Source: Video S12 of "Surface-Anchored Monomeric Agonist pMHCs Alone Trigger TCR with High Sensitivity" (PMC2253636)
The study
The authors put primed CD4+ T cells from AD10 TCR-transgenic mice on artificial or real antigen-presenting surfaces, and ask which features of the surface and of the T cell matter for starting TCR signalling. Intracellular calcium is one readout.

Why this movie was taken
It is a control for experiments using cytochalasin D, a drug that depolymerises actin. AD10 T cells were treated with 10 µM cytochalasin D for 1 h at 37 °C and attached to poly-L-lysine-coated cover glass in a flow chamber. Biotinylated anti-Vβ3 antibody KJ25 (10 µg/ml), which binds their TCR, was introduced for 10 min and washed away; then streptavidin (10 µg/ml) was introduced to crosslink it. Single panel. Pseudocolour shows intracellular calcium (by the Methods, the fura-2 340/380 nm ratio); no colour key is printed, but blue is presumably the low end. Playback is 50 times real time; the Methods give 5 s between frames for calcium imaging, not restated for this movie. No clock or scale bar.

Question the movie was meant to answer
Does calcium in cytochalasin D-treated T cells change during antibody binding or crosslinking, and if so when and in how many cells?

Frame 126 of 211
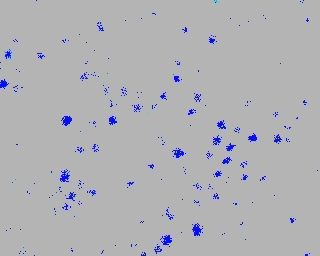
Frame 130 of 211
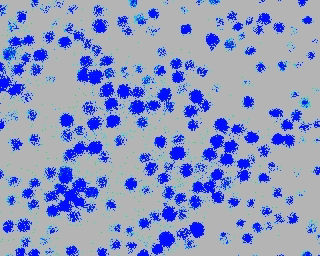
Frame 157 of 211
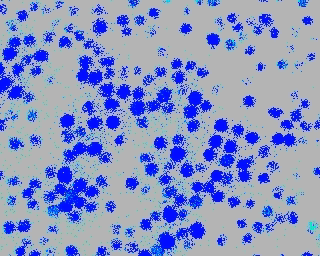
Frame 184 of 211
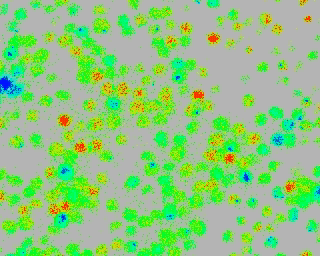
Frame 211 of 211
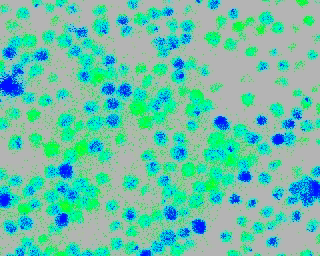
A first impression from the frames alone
Near-universal, near-synchronous calcium rise in actin-disrupted cells. Seen: the population is at rest in frame 157. By frame 163 nearly all cells read high, and many are at the top of the scale in frames 163-175. My notes put about 70% of readable cells up within 10-15 s and about 95% within 20-25 s. Inference: this is streptavidin clustering KJ25-bound TCRs, so the pathway from TCR to calcium survives cytochalasin D. No earlier event recruited cells together. Reagent arrival is unmarked, and the movie does not itself show that actin is gone.

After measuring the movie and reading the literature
Crosslinked T cells flux calcium despite cytochalasin D
In this one movie 149 of 151 T cell objects treated with an actin-disrupting drug raised their calcium, nearly all within about 20 seconds, late in the movie where the authors say they crosslinked the receptor antibody; this is the result the authors themselves report.

T cells normally need a working actin skeleton to respond to antigen on another surface. This movie asks whether cells given cytochalasin D can still raise calcium when antibody on their receptors is crosslinked by streptavidin. They do, and the authors say so.

What cannot be tested here comes first. Streptavidin entry is unmarked, there is no actin stain, and no movie shows streptavidin without the antibody. Cause and mechanism therefore rest on the protocol and on sister movies.

What is seen is clear. Of 151 segmented objects, 149 rose. None was green or higher on the calcium scale in frames 150-158; 12% were in frame 159, 64% in 160, 83% in 161 and 97% in 163. The middle 80% of onsets span about 15 s at the stated interval. Four segmentation settings gave between 113 of 116 and 169 of 172 responders. Cells stayed in place, and onset had no spatial order. Coverage does dip at frame 158 and debris enters, so a fluid disturbance coincides with onset. But 13 earlier dips were followed by at most one green object. The red end of the scale is clipped, so peak height is unknown.

The sister movies fit. Untreated cells respond to crosslinking (S11, 81 of 82 objects), as do cells given the drug with streptavidin (S13, 21 of 22 eligible). Drug-treated cells on antigen-loaded B cells do not (S10, 0 of 81), while 35 of 44 objects in the untreated counterpart S9 reach green. The drug pretreatment plus crosslinking itself is one movie.

The best explanation, at about 90%, is that streptavidin clusters the antibody-bound receptors and the calcium pathway below them survives the drug. A pure flow response is the main rival, at about 4%.

The source paper states the conclusion in its Results and in the caption. Figure 5 shows only the neighbouring experiments, and Figures 2 and 7 do not show it. The nearest outside paper opened, a 2016 review, says that actin inhibition harms calcium only for surface-bound stimuli and that crosslinking in solution gives prolonged calcium. I saw no prolongation: the share of strongly responding objects halves 8 frames after its peak, against 11 and 18 in S11 and S13. Nothing in the main finding is new.

One weak lead remains. During antibody incubation 0-5% of drug-treated objects read cyan or higher per 20-frame bin, against 4-32% in S11 and 5-80% in S13. The drug may blunt the response to antibody alone. The two untreated movies disagree widely and colour scales are unknown, so I give this 15%.

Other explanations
1. Flow or medium change alone raises calcium: about 4%. For: dip and debris at frame 158. Against: 13 earlier dips were followed by at most 1 green object, although whether those dips were flow or focus is unknown; antibody entry and wash, which the protocol requires, gave no collective rise. Decisive test (streptavidin without KJ25) is missing.
2. Display, focus or background artefact: about 1%. Against: neighbours change hue at different frames, positions are fixed, and the signal decays over about 40-50 frames.
3. Streptavidin acts through something other than KJ25-TCR: about 2%. Untested.
4. Other or unforeseen: about 3%.
Separate caveat, compatible with the main reading: actin may have been only partly lost in S12 (about 10%). Against: the same stated treatment gives 0 of 81 responders in S10. No actin stain.

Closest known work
PMC2253636 (opened; the source): same movie and conclusion; only my counts and timing are added.
PMC4779853 (opened; 2016 review), nearest outside paper: 'This effect of actin inhibition is specific to 2D stimulatory settings, since actin depolymerization when the TCR is cross-linked in solution leads to prolonged calcium responses (135)'. Same: calcium response to crosslinking survives actin loss. Differs: reported as prolonged; S12 falls within the movie. Its reference 135 was not opened.
PMC12992811 and PMC6156151 (opened by keyword): no matching passage found.
PMC8511163 (abstract opening only): antibody or tetramer clustering can trigger TCRs.
Left as new for the finding itself: nothing.

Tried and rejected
Travelling reagent front: not resolved. Slower response under the drug: not seen; 10-90% onset spread is 3 frames in S12, 4 in S11, 3 in S13. Stronger response under the drug: yellow or higher peaks at 92%, 83% and 72%, not claimed because scales may differ. Prolonged response under the drug: not seen, and the measurement points the other way; the share at yellow or higher halves 8 frames after its peak in S12, 11 in S11 and 18 in S13, with clipping and one movie each. Blank frames as biology: rejected. My first comparison of the antibody phase used fixed late-frame masks, which fail for moving cells in S11 and S13; repeated with frame-by-frame objects, with the same direction.

